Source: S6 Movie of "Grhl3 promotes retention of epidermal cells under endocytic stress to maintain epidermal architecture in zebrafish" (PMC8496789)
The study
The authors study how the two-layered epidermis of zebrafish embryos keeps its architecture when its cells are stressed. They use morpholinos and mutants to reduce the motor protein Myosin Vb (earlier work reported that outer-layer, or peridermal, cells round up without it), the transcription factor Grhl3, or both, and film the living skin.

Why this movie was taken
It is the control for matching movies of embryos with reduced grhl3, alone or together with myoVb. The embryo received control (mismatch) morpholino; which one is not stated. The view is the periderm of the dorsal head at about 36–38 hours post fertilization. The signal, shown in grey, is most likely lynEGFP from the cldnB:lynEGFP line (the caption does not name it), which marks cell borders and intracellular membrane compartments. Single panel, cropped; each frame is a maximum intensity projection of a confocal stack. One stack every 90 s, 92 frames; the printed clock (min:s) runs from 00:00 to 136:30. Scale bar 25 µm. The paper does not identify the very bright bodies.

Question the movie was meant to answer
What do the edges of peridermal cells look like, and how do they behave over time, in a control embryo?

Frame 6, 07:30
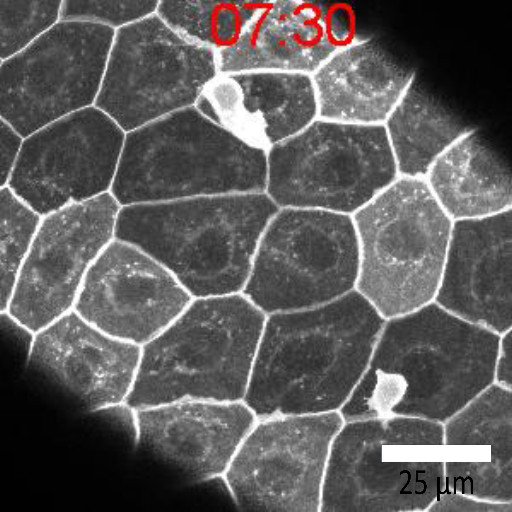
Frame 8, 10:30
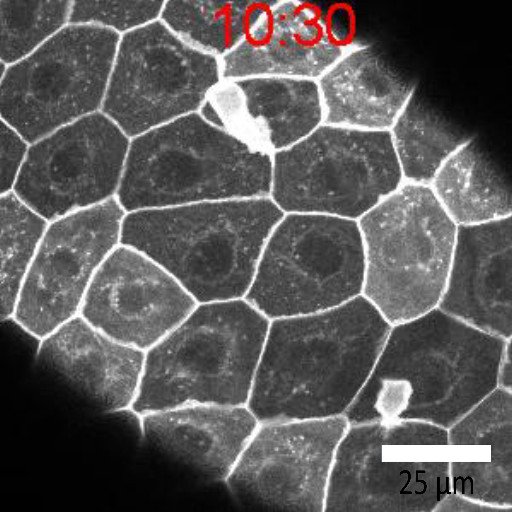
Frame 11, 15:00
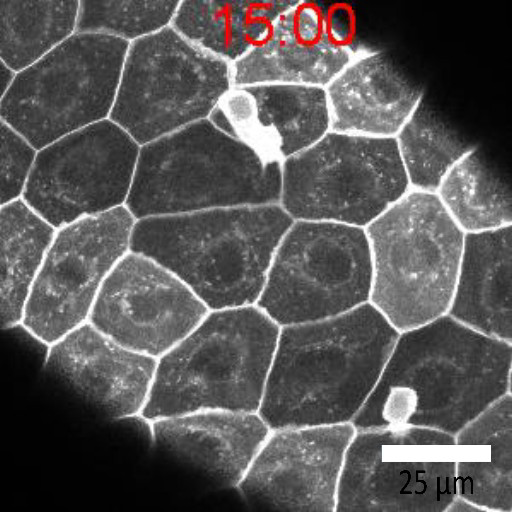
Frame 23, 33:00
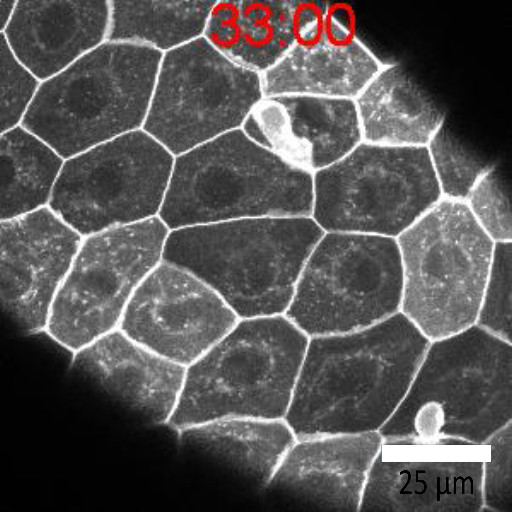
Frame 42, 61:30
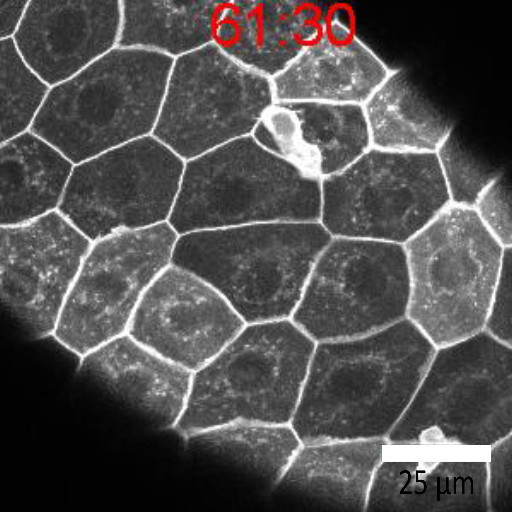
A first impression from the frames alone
An intensely labelled cell passes from one peridermal cell's territory to the next without any visible opening of the junctions. Seen: fine filaments reach over the neighbouring cell from about 04:30. A bristly foot spreads there by 33:00, and signal lies beyond the border from about 46:30. The rear is hidden at the border by about 73 min. A ragged front with a trailing stalk follows, and the stalk parts at about 119-120 min. The notes put the speed at about 0.2 µm/min relative to the sheet. Visible borders beside it stay closed. Established (work cited in the notes): precursors of neuromast-associated ionocytes migrate and are shown by cldnb:lynEGFP. Inference: a motile epidermal precursor or a slow immune cell crawls between periderm and basal layer. The background leaves these bodies unidentified, and they may also occur in the morphant movies, where they could be mistaken for edge phenotypes.

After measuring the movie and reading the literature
Bright motile cell slips past a skin-cell border
In the skin of one control zebrafish embryo, one small, very bright cell with fine projections moves in about two hours from the area of one surface cell to the next, and the border it passed is a continuous line afterwards.

Three things could not be tested and limit everything below: the cell's depth, because only a projection is available; its identity, because no marker was used; and the state of the border at the moment of crossing, because the bright cell and then the scale bar hide it.

What is seen is one complete crossing, by one of two bright bodies, in one control embryo. Zebrafish skin at this age is a tight outer periderm over a basal layer. The lower body starts inside the outline of one peridermal cell. From frame 3 it throws fine filaments over the neighbour; by frames 12-23 a bristly foot spreads there, with a waist at the border. By frames 70-80 it is rounded on the far side, with a ragged front and a stalk back to the border. The stalk parts at frames 80-84, leaves a stub, and the cell flattens against the next border. Its net shift is about 17.7 µm in 136.5 min, 0.13 µm/min, an approximate minimum. The upper body stays where it is.

After the passage the border is there. At the crossing site it is on average 2.1-3.6 times as bright as cytoplasm in frames 86-92, against 1.0-1.3 for the same measure where no border exists. Whether it stayed closed throughout is not shown: beside the body at frame 20 the line is weak in places. Passage beneath the junction is the likelier reading (0.7), but the stalk and stub would also fit a cell with a neck in the junction.

The other movies add little. In S1, a myoVb morphant, a bright body is on one side of a border before a 26-minute gap and on the other after it. In S8 a bright two-part body does not cross. No rate can be given, and no difference between treatments.

The strong epithelial reporter and slow pace argue for an epidermal cell rather than a leukocyte. Ionocyte lineage is my first choice at 0.5, because neuromast-ionocyte precursors migrate out of basal skin and are seen in this same line (PMC11528218). That work is the nearest I opened; what remains new is the earlier stage, ordinary head skin and the border-tethered crossing, all from one cell. Frog precursors also crawl beneath a sheet and probe its vertices. Metaphocytes appear later.

The paper does not report the behaviour in the passages and figures I read; its S3D control panel seems to show the same field with the upper body only. The decisive check is the original stack, then a foxi3 or leukocyte reporter.

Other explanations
1) Leukocyte. FOR: motile, protrusive. AGAINST: strong epithelial-promoter reporter, bright outline rather than internal spots, slow (leukocytes usually move at µm/min; established knowledge). About 0.1.

2) Metaphocyte (ectoderm-derived, macrophage-like). FOR: epithelial genes. AGAINST: described in skin from about 15 dpf and as fast movers. About 0.05.

3) Other epidermal or placodal cell (mucous precursor, lateral-line cell, motile basal keratinocyte). FOR: cldnB:lynEGFP is bright in the lateral line (established knowledge). AGAINST: a single cell, not a chain; nothing here excludes a mucous precursor or basal cell. About 0.25.

4) Cell with an apical neck in the junction that lets go and moves (passage partly through the junction plane). FOR: waist, stalk and stub at the border. AGAINST: no apical opening seen; border continuous afterwards. About 0.25 for position; compatible with ionocyte identity.

5) Delaminated peridermal cell under the sheet. FOR: the paper counts 3 delaminations in three grhl3;myoVb movies. AGAINST: this is a control, the body is far brighter than periderm, and it migrates. About 0.03.

6) Debris or dying fragment: ordered filaments, foot, stalk and re-flattening speak against it. Below 0.03.

7) Drift or projection artefact: cannot move a body across a border that drifts with the sheet. Below 0.01.

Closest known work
Nearest opened: PMC11528218 (matching passages). Same: basal-skin-derived precursors of neuromast ionocytes migrate, are imaged in cldnb:lyn-EGFP, and a pair invades. Different: 3 dpf or later, a neuromast as target, no passage under a periderm border in what I read. What is left as new: an earlier stage (36-38 hpf), head skin, and a crossing with a waist and a stalk tethered to the border, in one cell. It cites Peloggia et al. 2021, not found in search and not opened.

PMC9616887 (opened, matching passages): Xenopus multiciliated precursors move laterally under an epithelium and probe its vertices with filopodia. Different: frog, ends in integration.

PMC12327944 (opened, matching passages): keratinocyte cytonemes in post-embryonic zebrafish; no whole-cell crossing.

PMC7237208 (opened, matching passages): metaphocytes in skin; later and faster.

PMC1810426 and PMC6459544 (title and abstract openings only): specification of skin ionocyte progenitors.

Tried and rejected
- Automatic tracking through the middle failed: scale bar and letters split the body and were picked up as objects. Only frames 1-12 and 70-92 were used, and the late part is clipped.
- Watershed cell density over-split (median 79 µm²) and was discarded.
- Template tracking of vertices left residuals up to about 5 µm (the left border vertex -4.2 µm in y), so speed is approximate.
- A first border test near the left vertex at frame 92 gave only 1.07-1.15, and stretch 385-400 stayed uninterpretable; the claim is limited to columns 400-436.
- Bar-edge ringing just below the bar gives 1.2-1.4 at frames 40-60 (a different background reference), below the 2.1-3.6 averages at the crossing.
- Earlier wording that S1 repeats the crossing was narrowed: the passage falls in a 26-minute gap.
- The suggestion that such bodies were mistaken for edge phenotypes found no support: the S8 arrow marks dimmer sheet-like projections elsewhere.

